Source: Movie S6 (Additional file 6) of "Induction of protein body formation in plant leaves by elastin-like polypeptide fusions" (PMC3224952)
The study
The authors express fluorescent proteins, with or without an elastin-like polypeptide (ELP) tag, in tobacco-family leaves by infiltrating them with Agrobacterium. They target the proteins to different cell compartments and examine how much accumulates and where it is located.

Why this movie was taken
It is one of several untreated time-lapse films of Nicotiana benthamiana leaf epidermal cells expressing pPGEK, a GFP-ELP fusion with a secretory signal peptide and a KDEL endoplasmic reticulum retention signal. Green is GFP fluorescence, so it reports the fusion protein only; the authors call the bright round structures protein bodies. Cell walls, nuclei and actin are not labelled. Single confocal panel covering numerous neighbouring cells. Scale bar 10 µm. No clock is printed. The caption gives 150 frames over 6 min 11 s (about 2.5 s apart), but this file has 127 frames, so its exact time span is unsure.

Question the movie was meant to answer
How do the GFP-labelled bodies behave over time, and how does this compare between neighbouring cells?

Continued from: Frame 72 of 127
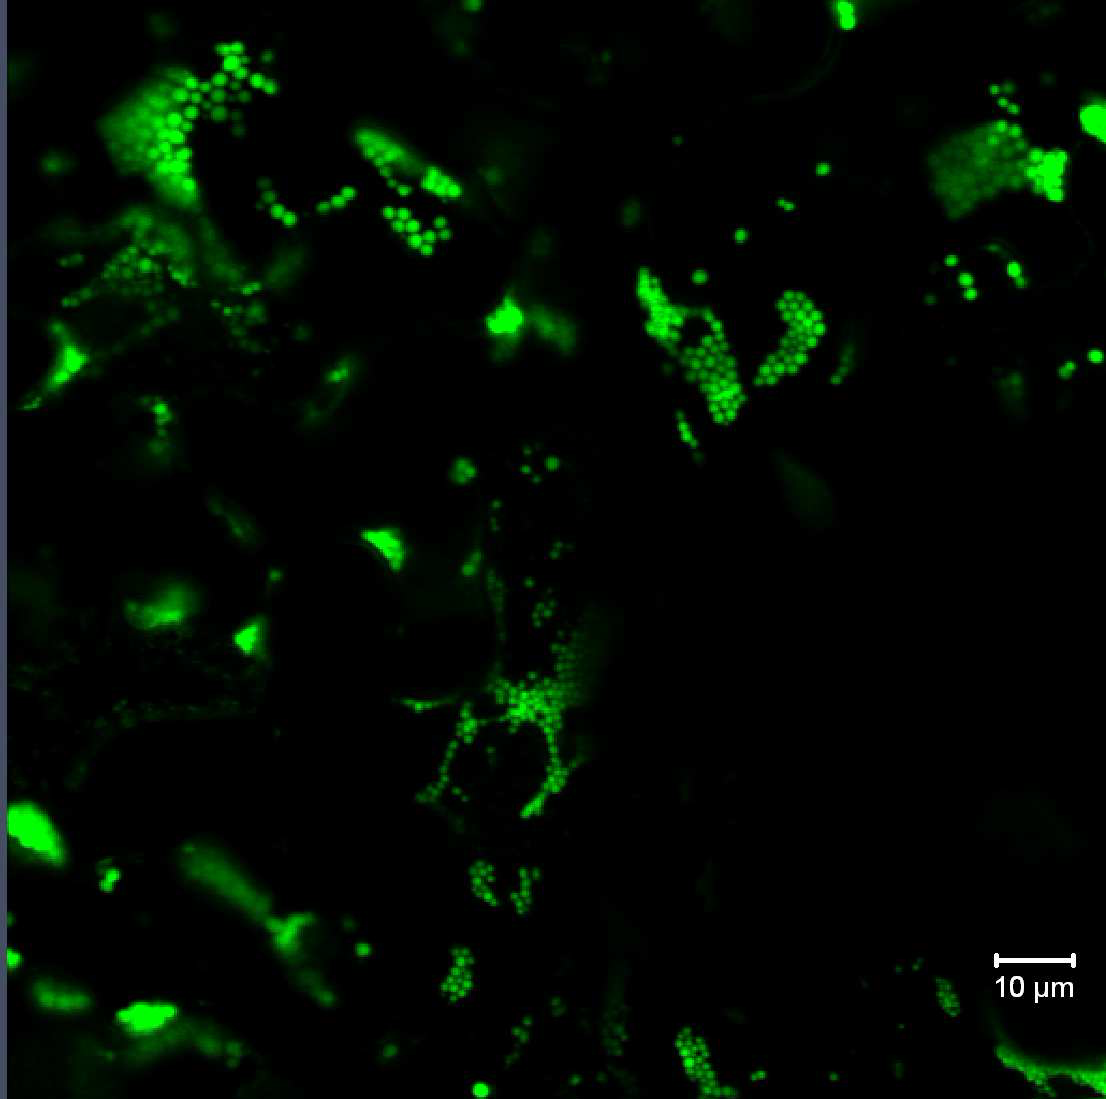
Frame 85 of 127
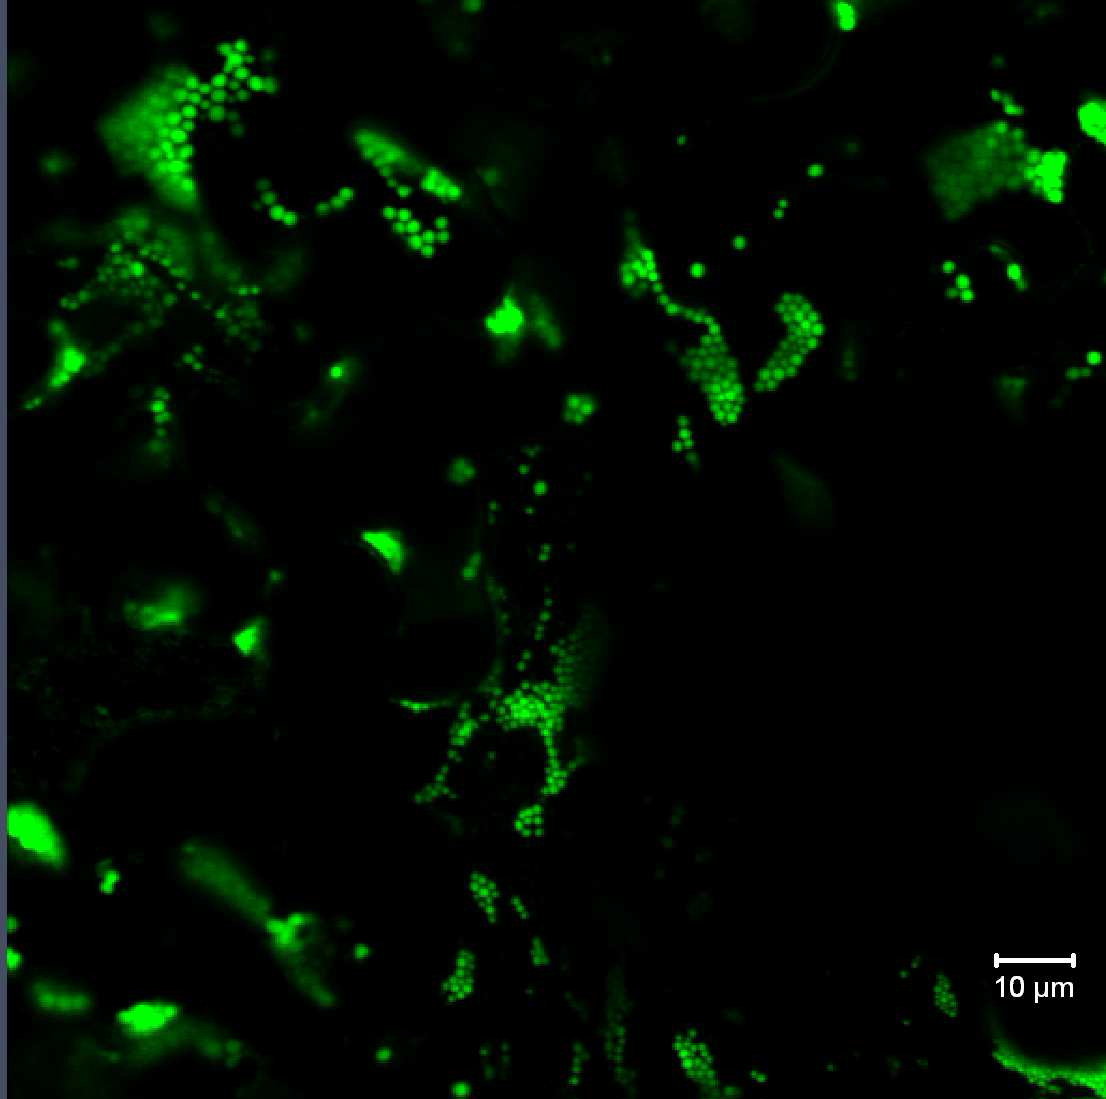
The flank group pulls away from the lower raft without fully separating. It advances about 5 µm in the first ten seconds or so, then nearly stalls while its dim leading end extends, probably out of the focal plane. One side of the earlier loop opens, and the other remains as a single file of bodies joining group to raft. This bridge stays kinked rather than straightening, and one arm lies where the short file had rested since the movie began, so it probably follows a cytoplasmic strand or ER tubule that was already there instead of being a taut tether. The raft comes away about a quarter larger in area than before contact, with dimmer bodies added on the flank side, so it has probably kept some of the passing load. In leaves expressing GFP-ELP, ER membrane surrounds such bodies and joins them (PMC4876836), but no membrane is labelled here.

The stalled load beside the upper-middle mass starts again: part breaks off, moves roughly 10 µm, mostly early, then slows and sharpens into a rosette of separate bodies, while the rest stays behind.

In the central population, the curved limb sheds its tip as a compact cluster, and a loose group above thins into a file. The upper raft and upper-left wedge hold still, so drive remains local.

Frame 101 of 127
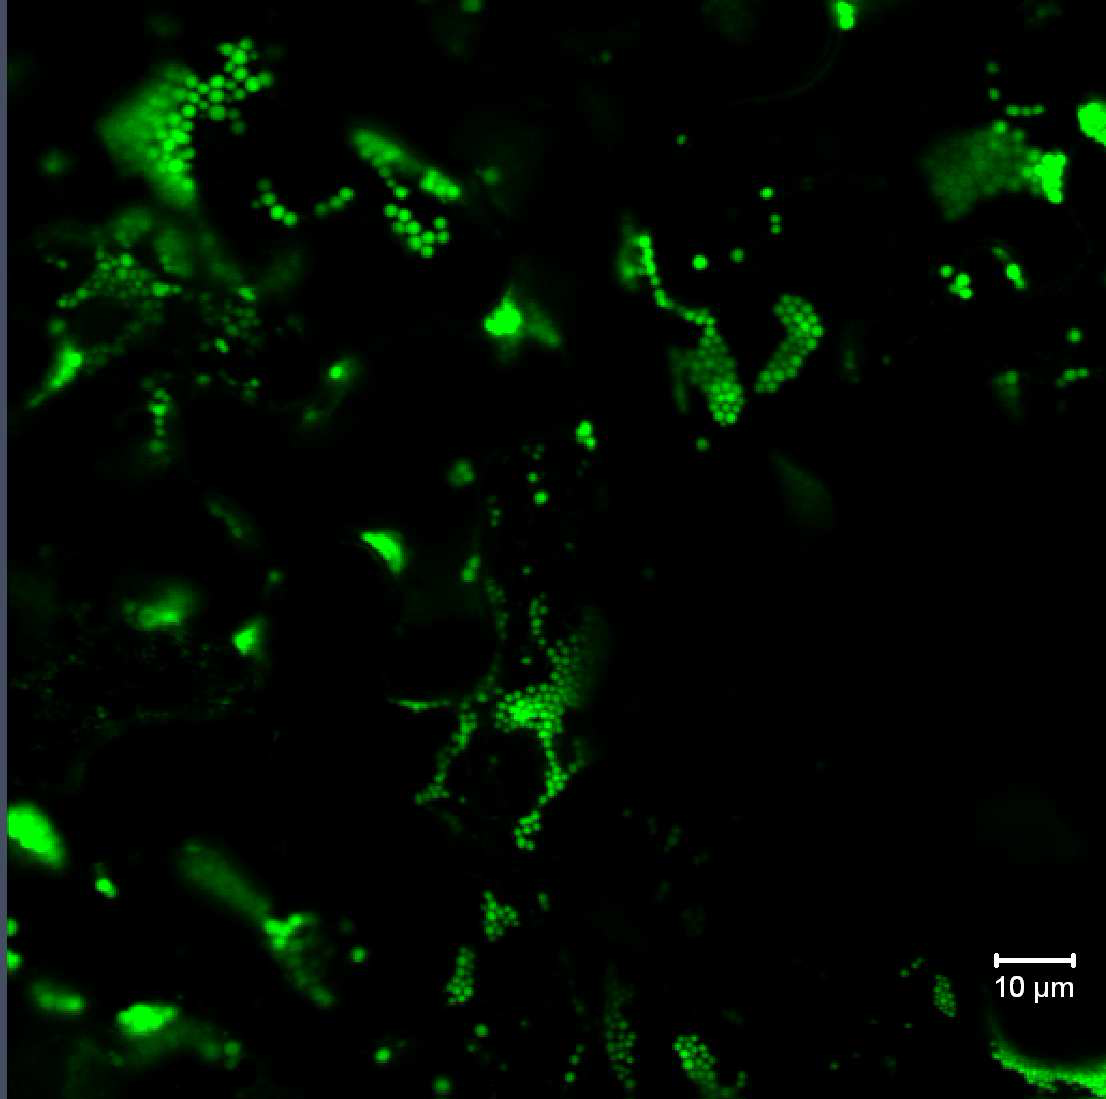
Streaming is pulling packs of protein bodies apart again, while other bodies stay parked within the same stretch of cytoplasm. The rosette that had slowed splits in two. Its leading part stretches into a short file, moves roughly 10 µm onward and dims, probably leaving the focal plane, while the rest advances only about 3 µm. The bodies therefore do not adhere lastingly.

Beside the lower raft, single bodies cross from its flank and dock at the kink of the bridge. The small group left below the raft first lingers, then elongates and climbs about 8 µm along the flank, leaving one body behind. This flank has now carried a series of loads, all in the same sense, which suggests a persistent track, probably actin bundles of fixed polarity, whose use is intermittent.

The bridge keeps its kink although bodies at its far end realign into a row. A stable cytoplasmic strand or ER tubule explains this better than chance alignment, but no membrane is labelled.

In the central population, the shed tip stretches back toward its limb, nearly rejoining it. The upper raft and upper-left wedge remain still.

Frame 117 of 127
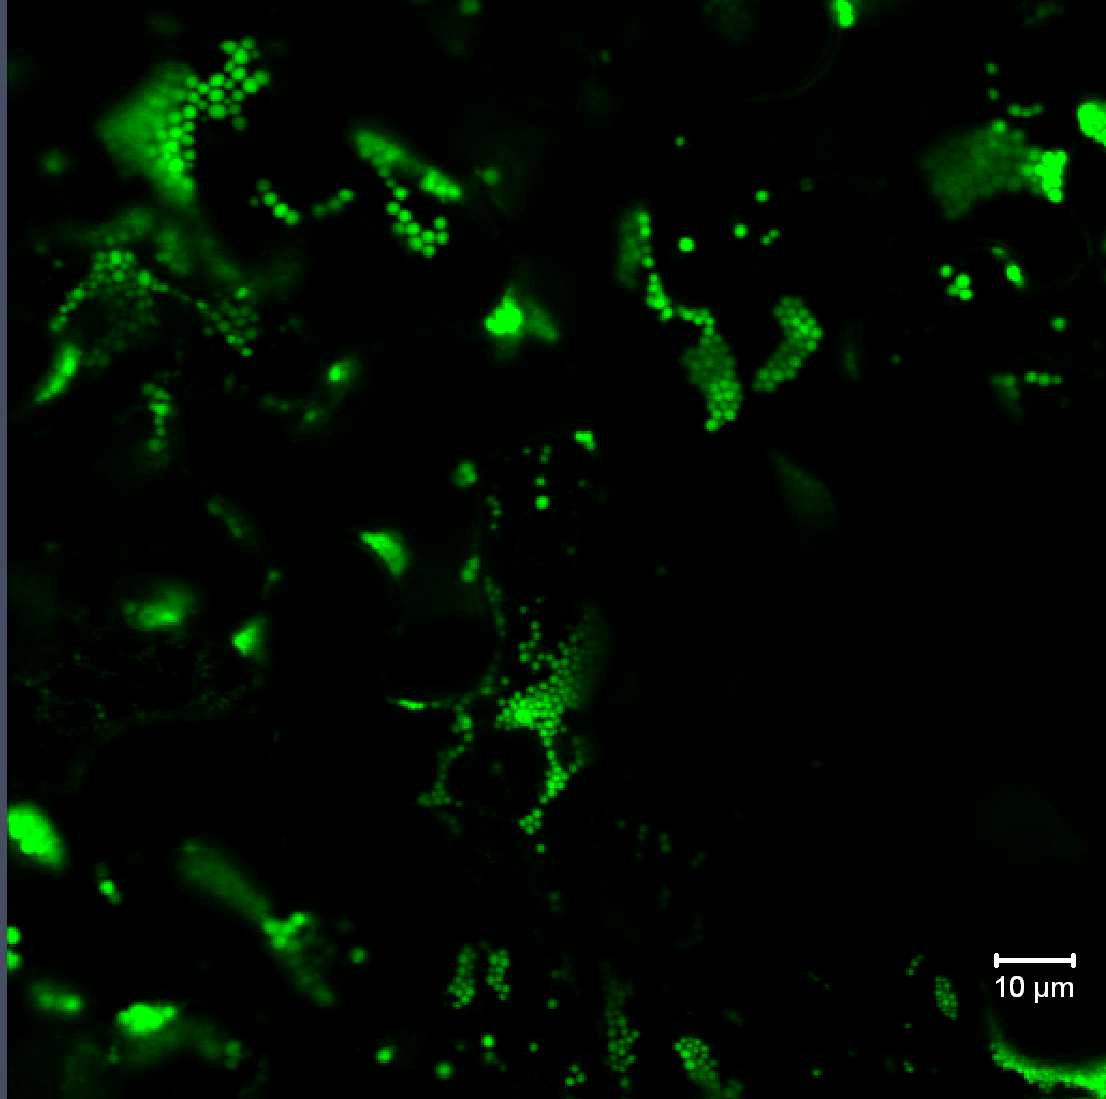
Streaming is now delivering a whole group of bodies into the bridge, where only single ones had docked before. The small group climbing the lower raft's flank advances another 8 µm or so in roughly 20 s, then stops at the kink, where the single file thickens into a bunch. The body it left behind drifts about 2 µm and docks at the raft's lower tip. Both fit cytoplasm or ER continuous from flank to raft and bridge, with the kink perhaps marking a junction of strands, though neither membrane nor actin is labelled.

In the central population, the curved limb first strings its tip out into a longer file, then ends as a compact knot with one body trailing. Further along, a loose group travels about 7 µm, touches a parked cluster and settles beside it as a parallel column, so contact again does not mean fusion.

Below the upper-left wedge, small bodies gather into arcs and a denser patch, probably along vacuole edges. The wedge and upper raft stay still, so motility remains sharply local.

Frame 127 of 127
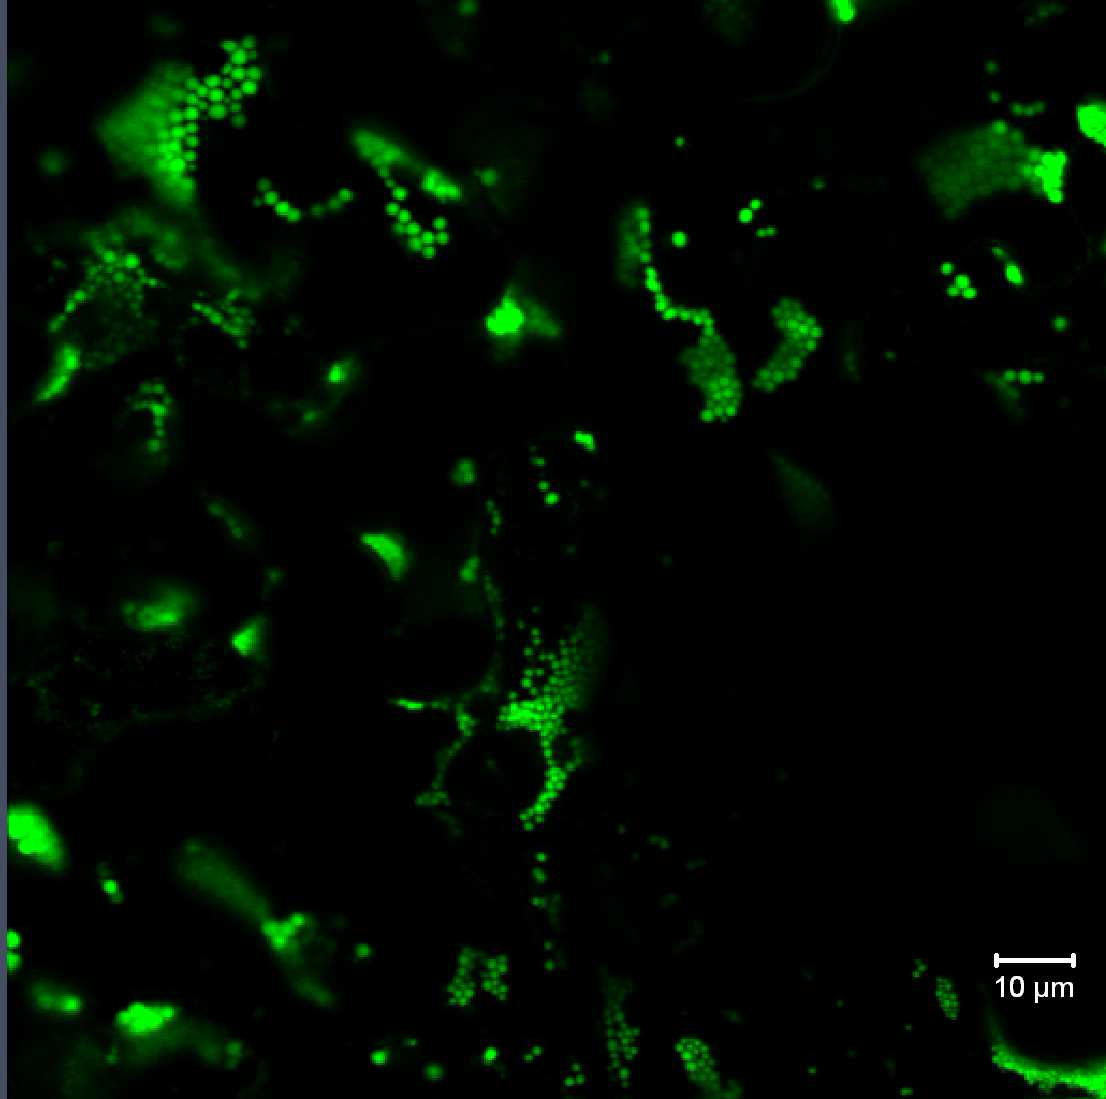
Cytoplasm in the bridge spreads its cargo again. The bunch delivered to the kink loosens over about 25 s into an even single file, while the kink stays put. That supports a lasting narrow channel, probably a cytoplasmic strand or ER tubule, through which protein bodies are redistributed. The body docked at the lower raft's tip settles into its edge, still distinct. Nearby, two isolated bodies close a gap of a few micrometres and touch without visibly fusing.

In the central population, the limb's terminal knot thins, and a spaced row of bodies appears beyond it, reaching about 17 µm from its tip. These may have come from the limb or risen into focus along a shared strand. The two parallel columns now link at one end, and the arcs below the upper-left wedge loosen.

The wedge and upper raft still hardly move, and traffic elsewhere has slackened: no load runs along the raft's flank, and the central population rearranges less than half as fast as at the start. Across the movie, bodies behave as discrete cargo moved intermittently and locally, probably by actomyosin; without labelled walls, differences between cells cannot be fully separated from differences within one.

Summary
These leaf cells hold GFP-ELP in the endoplasmic reticulum, where it has probably condensed into protein bodies roughly 1–2 µm across. Thin cytoplasm around the vacuoles carries these bodies, probably by actomyosin streaming. Times assume 2.5 s per frame and would run longer, with lower speeds, if the file spans the full 6 min 11 s.

By 30 s, some groups travel while neighbours stay parked. Around 65 s the bright raft that had pivoted rests, and small bodies in the dim central population move at a few tenths of a micrometre per second. Bodies passing the raft's flank are faster: small files run at about 2–3 µm/s before 60 s, a compact group at about 2 µm/s near 80 s, and a larger pack at about 0.8 µm/s from 160 to 180 s. Every load on this flank goes the same way, while the lane past the upper-middle mass carries loads the opposite way. The large pack meets the lower raft at about 165–175 s, leaving the raft about a quarter larger. From about 180 s a kinked single file bridges them, and it persists to the end (315 s), gaining a small group near 270 s and spreading it afterwards. The central cluster repeatedly extends, sheds and regains limbs, but rearranges less than half as fast by the end. The large wedge-shaped group keeps its place throughout, although the bodies beside it slowly repack.

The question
The movie answers partly. It clearly shows that the bodies move as discrete cargo, singly, in files or in deformable packs, with stops and restarts but no clear reversal on the two main lanes. They touch and crowd without visible fusion (frames 101–127). Motility differs sharply over short distances: the wedge and its nearby files stay almost in place from frame 1 to 127, while the central cluster and the lower raft's flank are remodelled (frames 43, 65, 101).

Cell-to-cell comparison is weaker. The dim central population, with its smaller bodies, is probably a different cell from the brighter groups, but walls are unlabelled and stationary and moving bodies may share one cell. Actin dependence is not tested here. In the companion films with latrunculin B or a dominant-negative myosin XI-K tail, clusters keep their places and the bodies only jitter, which supports actomyosin drive.

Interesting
1. Bodies look similar in size within a group but differ between groups: neighbours sit about 1.1 µm apart, centre to centre, in the dim central population, 1.3 µm in the rafts and 1.7 µm in the upper-left files. Size may follow how much fusion each cell has accumulated. Fairly sure of the difference, unsure of the cause; test with z-stacks, a wall stain and a co-expressed reference reporter.

2. Bodies pack tightly for minutes without visible fusion. Solid contents are an unlikely reason: in a companion film, bleaching one spot dims a whole large body evenly while its neighbours stay bright. Other work finds ER membrane around each ELP body, and contents passing between bodies through the ER within minutes (PMC4876836), so distinct bodies need not be isolated ones. Fairly sure they stay distinct; membrane between them is the likely reason. Test with an ER membrane marker while bodies touch.

3. The bridge keeps its kink for over 100 s while cargo enters and redistributes (frames 76–127), and one arm lies where a short file had rested since frame 1. It may be an anchored strand or ER tubule. Sure of the persistence, moderately sure of a channel; test with ER, actin and plasma membrane markers.

4. Two lanes a few micrometres apart each keep one direction for minutes. Actin bundles of opposite polarity could explain it. Sure of the directions, unsure of the cause; test with an actin marker and faster imaging of the same lanes.

